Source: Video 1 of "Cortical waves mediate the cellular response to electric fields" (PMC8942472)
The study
The authors image signalling and actin activity at the cell cortex of Dictyostelium discoideum, in ordinary single cells and in electro-fused giant cells, on flat or nanoridged surfaces, with and without an applied electric field.

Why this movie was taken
It is the ordinary-size cell example, shown before the giant cells. It is a time-lapse confocal view of the basal surface of a single, differentiated cell on a flat surface; no electric field is mentioned for this movie. The cell co-expresses PHcrac-GFP (green, reports the membrane lipid PIP3, used as an indicator of signal-transduction activity) and limE-RFP (red, reports filamentous actin). There is one merged panel. Other coloured objects near the frame edges are not identified by the caption. Images were taken every 4 s and play at 5 frames/s; the printed clock runs from 00:00 to 04:28, read as min:s from the stated interval. Scale bar 10 µm.

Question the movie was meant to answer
Where in a single cell do the PIP3 and F-actin signals appear over time, and how do they relate to each other and to the cell's movement?

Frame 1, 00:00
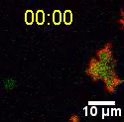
A Dictyostelium amoeba crawls by building actin-filled protrusions at some parts of its cortex while the rest stays quiet and contractile. From other work, active Ras recruits and activates PI3-kinase, which makes PIP3 in the plasma membrane, and PTEN removes it. This signalling network is excitable: a local disturbance can grow into a patch, spread and then die out, and it biases Arp2/3-driven actin assembly, which can also flicker by itself. PHcrac leaves the cytosol to bind PIP3, and limE marks newly polymerised actin, so together they can show whether lipid signalling and actin assembly share sites and timing, and whether those sites become leading edges. Differentiated cells are usually polarised, with activity confined to a small front.

At this moment the cell has no single dominant front. Its basal surface, about 18 µm long, extends several blunt lobes, and limE is enriched around their margins, so actin is probably assembling at competing sites. PHcrac spreads across the interior, which probably includes unbound cytosolic probe, but overlaps limE in the lobe facing the open substrate, a candidate site of PIP3 production. One frame cannot show which lobes are advancing or retracting.

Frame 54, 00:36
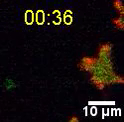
The cell drops one round of actin assembly and starts another, pushing a new pseudopod onto the open substrate. By 00:12 limE has faded from the lobe facing that side and its edge has slipped back about 1 µm. limE recovers there by 00:20 and peaks around 00:24, and the edge advances with it: a narrow tip gains about 4 µm between 00:12 and 00:32, then broadens by 00:36. Such loss and regrowth at one site fits an excitable network, probably with Arp2/3-driven branched actin pushing the membrane. By 00:36 the brightest limE lies toward the pseudopod's base, a few micrometres behind its tip.

A smaller limE-rich lobe forms on the lower flank, and the upper lobe persists, so the fronts still compete. The original lower lobe has withdrawn, while a limE-positive extension leaving the field thins, perhaps a stretched adhesion or a retracting protrusion.

PHcrac overlaps limE in the upper lobe around 00:12–00:16, but shows no clear matching peak at the brightest limE patch in the new pseudopod. Strong actin assembly therefore need not coincide with strong PIP3 here, although cytosolic probe could mask a weak patch.

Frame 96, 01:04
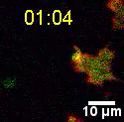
The pseudopod facing the open substrate now gains a strong PIP3 signal and becomes the cell's most active site. Its tip advances about 2.5 µm, mostly by 00:48. The bright limE of 00:36 sat near the pseudopod's base, which never gains a PHcrac patch; a second limE patch appears at the tip by 00:44. PHcrac becomes distinct at that tip around 00:48–00:52 and is brightest at 01:00, as a compact patch overlapping limE. Actin assembly therefore precedes strong PIP3 here by roughly 12 s at the tip itself. In giant Dictyostelium cells, the actin network is thought to feed back on the signalling network (PMC6413885), which could explain this order. The rounded patch could also be a small macropinocytic cup, which is likewise rich in PIP3 and actin.

Elsewhere the cell quiets: the upper lobe loses much of its limE by 01:04, the lower lobe draws in, and the opposite extension thins to a faint strand, probably a retraction fibre. The body shifts slightly toward the PIP3-rich lobe, consistent with one front winning. A spike about 3 µm long by 01:04 is probably a filopodium.

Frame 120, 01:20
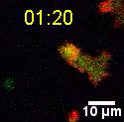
The cell commits to a single front: the PIP3-rich pseudopod surges outward, its leading edge gaining 5–6 µm in 16 s, about twice its advance over the previous 28 s. PHcrac dims at 01:08 as the surge begins, then rebuilds and spreads as the front moves, while limE stays high throughout. At 01:08–01:16 PHcrac peaks at the outer side with the brightest limE just behind. By 01:20 the two overlap broadly across the front. The PIP3 burst of 01:00 was therefore not simply sustained; signalling re-grew with the advancing membrane, alongside actin that was already there. A small lag between channels could exaggerate the offset at a moving edge. The expansion weakens the macropinocytic-cup reading from 01:04, without excluding a cup within the front. The front overtakes the spike by 01:12, so the filopodium was probably absorbed.

The rest of the cell narrows and the opposite retraction fibre shortens, yet the rear moves only 1–2 µm, so the cell stretches. Remaining adhesion probably holds the rear while myosin II contraction, known from other work to retract it, catches up. Weak limE persists at the rear lobes without a clear PHcrac patch.

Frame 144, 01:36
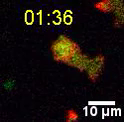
The cell now turns the surge into a broader front and begins to bring its rear along. The leading edge slows to about 2–3 µm in 16 s while the front widens from roughly 6 to 9 µm, so the active zone is spreading sideways more than racing forward. By 01:36 PHcrac fills the front's centre and limE is more prominent around the margin, including its sides and back. A PIP3-rich domain bordered by actin fits an excitable patch expanding along the basal membrane, with actin assembly strongest near its boundary. A macropinocytic cup can look similar, so that reading regains some weight.

A small PHcrac-positive bump with little limE appears on the front's upper edge at 01:36, perhaps a new projection, though it is seen only once.

The rear draws in about 2 µm and loses one of its prongs by about 01:24, nearly matching the front's advance. Adhesions there are probably releasing under myosin II contraction, while limE weakens in the rear's upper lobe.

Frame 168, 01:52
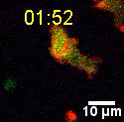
The cell now turns by extending its existing front sideways. The small bump seen at 01:36 was a real projection: it lengthens by at least 3 µm, mostly by 01:44, then widens, while the former leading edge barely advances. The projection first carries weak PHcrac with limE no stronger than at resting margins, and by 01:48–01:52 both signals extend into it. The excitable patch has probably spread into this sector and steered the pseudopod. Its pace, about 0.4 µm/s, is ordinary for actin-driven pseudopods, which average about 0.55 µm/s in starved cells (PMC7725310). A pressure-driven bleb, normally much faster (PMC5154761), is therefore not required, though it cannot be excluded at 4 s intervals.

PHcrac changes from a rounded domain to one elongated along the new direction, while limE concentrates behind it, at the boundary with the neck, from 01:44. This keeps the pattern of a PIP3 domain bordered by actin, and the elongation argues against a simple closing macropinocytic cup. A limE-rich knob also appears on the front's flank at 01:52.

The rear narrows and draws in about 2 µm, leaving its upper prong as a thin strand, probably a retraction fibre.

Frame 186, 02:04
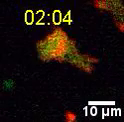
The cell reverses its turn by sending a second pseudopod from the former leading edge, so the sideways extension at 01:52 was one branch of a splitting front rather than a lasting change of course. A PHcrac-positive bulge with no extra limE appears by 01:56. It advances steadily, about 1.5 µm in each 4 s step, reaches about 5 µm by 02:04 and widens to fill the notch beside the upper projection, which stops lengthening.

PHcrac shifts about 2 µm toward the new lobe, while limE strengthens into a broad band behind it, next to the neck. There PHcrac falls as limE reaches its maximum, so the membrane the PIP3 patch leaves becomes actin-rich. This fits a travelling excitable patch with an actin-rich trailing boundary. This is the second protrusion to start without a limE peak at its edge, so limE intensity does not simply predict where the edge moves. The steady, pseudopod-like pace favours sparse new actin over a single bleb, although some of the PHcrac may be cytosolic probe.

The limE-rich flank knob rounds up at 01:56, then flattens into the body. The rear draws in 1–2 µm and remains forked, probably still held by two adhesions.

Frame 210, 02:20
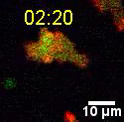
The cell spreads to its widest and lets its old actin band disperse while the PIP3 patch survives and moves on. The forward lobe gains about 4–5 µm, half of it by 02:08, and stalls by 02:16–02:20. Its edge carries no more limE than resting margins while it advances, and limE rises in the lobe as it slows. The step size never exceeds ordinary pseudopod growth, so sparse actin later reinforced by a cortex fits at least as well as a bleb.

PHcrac dims and becomes diffuse at 02:08–02:12, but its centre keeps drifting about 3 µm away from the neck. By 02:16–02:20 it has strengthened again as a bright band between the forward lobe and a new bulge beside the upper projection, which narrows and lengthens. The patch probably travelled there while weakening and recovering; it did not enter the forward lobe's tip. The limE band by the neck stays nearly in place and fades by 02:20, while limE appears at the PHcrac band's lower end, again bordering PIP3.

The rear fork merges into one blunt tail and draws in about 2–4 µm, so its adhesions are probably releasing as myosin II contracts.

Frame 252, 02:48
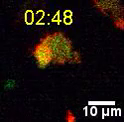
The cell resolves its split front by moving one PIP3 patch across to the opposite flank and building actin on it. The forward lobe draws back about 3 µm, mostly by 02:36. The upper projection becomes limE-rich and lengthens slightly until about 02:28–02:32, then thins and is gone by 02:48. The PHcrac band at its base slides steadily from 02:24 toward the lower flank, at roughly 12 µm per minute, without going out. This fits an excitable patch travelling along the membrane better than one dying and reigniting.

Actin follows the lipid signal. At 02:20 limE is barely enriched within the bright PHcrac band; over the next 8–12 s limE rises strongly there, and by 02:32 both signals form one patch that reaches about 5–6 µm across by 02:48. The earlier PIP3 domain bordered by actin is therefore not a fixed arrangement; actin filled in as the patch matured. A bulge of about 2 µm then emerges from this patch, its tip again PHcrac-positive without extra limE, suggesting another turn.

The tail shortens about 3 µm, so the cell compacts from roughly 25 to 19 µm and its footprint shrinks by a fifth, probably by myosin II contraction as adhesions release at both ends.

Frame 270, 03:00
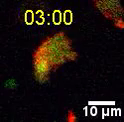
The cell turns, driving the bulge seen at 02:48 out as a new pseudopod roughly at right angles to its old axis. The tip gains about 5–6 µm, close to 2 µm in each 4 s step. This sustained extension, in size and pace like ordinary pseudopods of starved cells (PMC7725310), fits actin-driven growth better than a single bleb, which usually inflates quickly and then stalls, although repeated blebs remain possible.

The PIP3-rich zone shifts about 4 µm the same way while weakening by about a third. limE follows only about 2 µm and lingers along the flank the patch has left. The excitable patch is probably travelling into the protrusion, with actin trailing behind it. By 03:00 the brightest PHcrac is a compact spot overlapping the leading side of the limE patch near the pseudopod's base, and the advancing tip carries only weak PHcrac and limE. Peak PIP3 therefore marks the active side here, not the exact leading edge.

The opposite side barely moves, so the cell lengthens along the new axis into a crescent. The old tail prong shortens 1–2 µm, consistent with its adhesion letting go.

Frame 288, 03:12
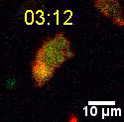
The new pseudopod pauses its extension and fills with actin. Its tip gains only about 1–1.5 µm, nearly all by 03:04, then stalls. The compact PHcrac spot near its base drifts forward by about 2 µm and dims by about a third, while the limE patch slides some 3–4 µm forward to coincide with it by 03:08. limE also extends into the formerly limE-poor tip. Overall limE enrichment does not grow, so actin assembly is probably catching up with an established PIP3 patch, shifting its site as PIP3 begins to decline. PIP3 leads actin here, as in the patch that filled with limE at 02:20–02:32, and opposite to the pseudopod at 00:36–01:04, where actin came first. An edge that gains limE as it slows repeats the forward lobe at 02:20; a pressure-driven start remains possible, though the steady growth before the stall does not require one.

By 03:12 the pseudopod has widened, filling the crescent's inner hollow, so growth has probably turned sideways. limE fades along the flank behind it, concentrating activity at this one end. The old tail prong shortens about 1 µm, but the rest of the rear barely moves, probably still adherent.

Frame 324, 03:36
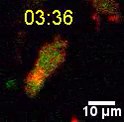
The cell replaces its stalled tip with a neighbouring protrusion and resumes its advance as a straighter, more polarised cell. The limE-positive tip of 03:12 draws back by about 1 µm, and by 03:20 a PHcrac-positive, limE-poor bulge emerges beside it. The bulge becomes the new tip, bends back toward the long axis by 03:28, and advances about 4–5 µm between 03:24 and 03:36. That steady pace suggests continued growth with sparse actin or repeated blebs more than a single bleb. The weak PHcrac in it may be partly cytosolic probe.

Behind the tip, the limE band follows by about 3 µm and keeps its strength, while PHcrac first extends into the base of the bulge and then loses about half its enrichment between 03:28 and 03:32. The patch thus changes from PHcrac–limE overlap to limE-dominated. This supports the idea that PIP3 fades before actin here, leaving an actin-rich band at the protrusion's base, as at 02:04.

The body's side prong withdraws, probably through adhesion release and myosin II contraction, but the far end moves only about 1–1.5 µm, so the cell stretches from roughly 22 to 25 µm.

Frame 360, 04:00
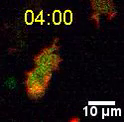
The cell stops lengthening, and the activity that follows into its new front is already weakening. The tip gains about 2 µm by 03:44, stalls, then slips back about 1 µm by 04:00, while the front widens by about 2 µm and a waist forms behind it.

PHcrac brightens briefly beside the limE band at 03:40, so PIP3 signalling had not ended at 03:36, but by 03:44–03:48 it is weak again. The limE band spreads and dims over the same period, then gathers by 03:56 about 4 µm closer to the tip, with weak PHcrac overlapping it. Total limE enrichment at the front falls by about half over the interval, so actin moves into the stalled protrusion without being renewed at its earlier strength. Actin again fills in as extension slows, as at 03:12. By 04:00 limE also lines both flanks of the front, perhaps because activity is spreading sideways or the cortex is reinforcing them, while the interior behind the patch is limE-poor.

The rear body draws in about 2 µm, leaving a thin strand, probably a retraction fibre. Myosin II contraction is probably catching up with the earlier stretch.

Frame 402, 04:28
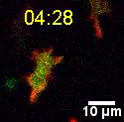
The cell lets its broad front break up and ends the movie advancing on a narrow protrusion rich in F-actin but with little visible PIP3. By 04:12 the PHcrac–limE patch has dispersed and the front has withdrawn about 2 µm; the whole footprint shrinks by about a fifth by 04:20. A limE-dominated prong grows about 2–3 µm from its flank by 04:12, then partly retracts as limE gathers at the original tip. That tip narrows and advances about 4 µm by 04:28, mostly after 04:20, so the two fronts probably competed. Unlike the earlier limE-poor starts, actin accompanies this advance, consistent with assembly needing little local PIP3. A neighbour, probably another cell, extends a similar limE-rich, PHcrac-poor process.

The rear strand draws in about 3–4 µm, while a side projection narrows with its tip nearly fixed, probably anchored as the body contracts around it. Overall, the first sustained front began with actin, later patches showed PIP3 before actin at the same membrane, and this last protrusion advances on actin with little PIP3; neither signal alone marks where the edge moves.

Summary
A Dictyostelium cell moves by letting an excitable signalling and actin network fire at small parts of its cortex, while the remaining cortex contracts and releases. This cell began with several limE-rich lobes and no dominant front (00:00). One pseudopod grew with bright F-actin (00:36), gained PIP3 (brightest at 01:00) and surged 5–6 µm in 16 s, with both signals overlapping at its front (01:20). The front then widened and split, while the PIP3 patch drifted forward and the actin band it left behind faded (01:36–02:20). The patch next travelled steadily to the opposite flank, at about 12 µm per minute, as both projections were lost (02:20–02:48), and on toward the base of a new pseudopod roughly at right angles (03:00–03:12). A neighbouring bulge replaced the stalled tip (03:36), activity in that front weakened (04:00), and it broke up, leaving a narrow, actin-rich protrusion (04:28). The rear followed in steps through thinning strands, probably as adhesions released under myosin II contraction. Despite these turns, the body travelled roughly 23 µm net, about 5 µm per minute.

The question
PIP3 appears mainly as one compact patch, a few micrometres wide, at the currently active end of the cell. F-actin appears there too, but also at margins, side prongs and the tail. Their order changes. In the first front, actin came first and strong PIP3 followed by roughly 12 s (00:44–01:00). From about 01:40 to 03:45 the order is mostly the reverse: at a given spot of membrane limE usually peaks some 8–12 s after PHcrac, so a moving PIP3 patch leads and actin fills in or trails behind it (02:04, 02:32, 03:08). Patches mark the active side and often precede turns, but peak PIP3 usually lies behind the advancing edge, and the 04:28 tip advanced with little visible PIP3. The movie answers location clearly and timing fairly well, but not causation: it follows one cell, without perturbation, at 4 s intervals, and cytosolic probe can mask weak patches.

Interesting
1. Several bulges started without extra limE and gained actin as they slowed (02:04–02:20, 03:00–03:12, 03:20–04:00). They grew at roughly 0.4 µm/s, close to ordinary pseudopods of starved cells (about 0.55 µm/s; PMC7725310), and no faster than the limE-rich surge by much, so sparse actin is more likely than single blebs, which expand much faster (PMC5154761). I am confident of the pattern, less so of the mechanism. Faster imaging with a membrane marker, plus myosin II or Arp2/3 inhibition, could separate these.

2. PIP3 domains were sometimes bordered by F-actin (01:36, 02:20), but overlapped it elsewhere. In giant cells, PHcrac waves form one band while limE peaks at both of its edges (PMC6413885), and macropinocytic cups and basal waves both carry a ring of the actin activator SCAR around PIP3 (PMC5154761). The steady travel of the patch from 02:20 to 03:04 favours a wave there; a cup remains possible at 01:36. Three-dimensional imaging with a fluid-phase dye would test for cups, and an active-Ras reporter would test for waves.

3. Narrow limE-rich, PHcrac-poor processes ended the movie in this cell and in a probable neighbour (04:28). Actin assembly may sometimes need little local PIP3. Confidence is low, with few examples. Quantified PHcrac against a cytosolic reference, repeated under PI3-kinase inhibition, would test this.

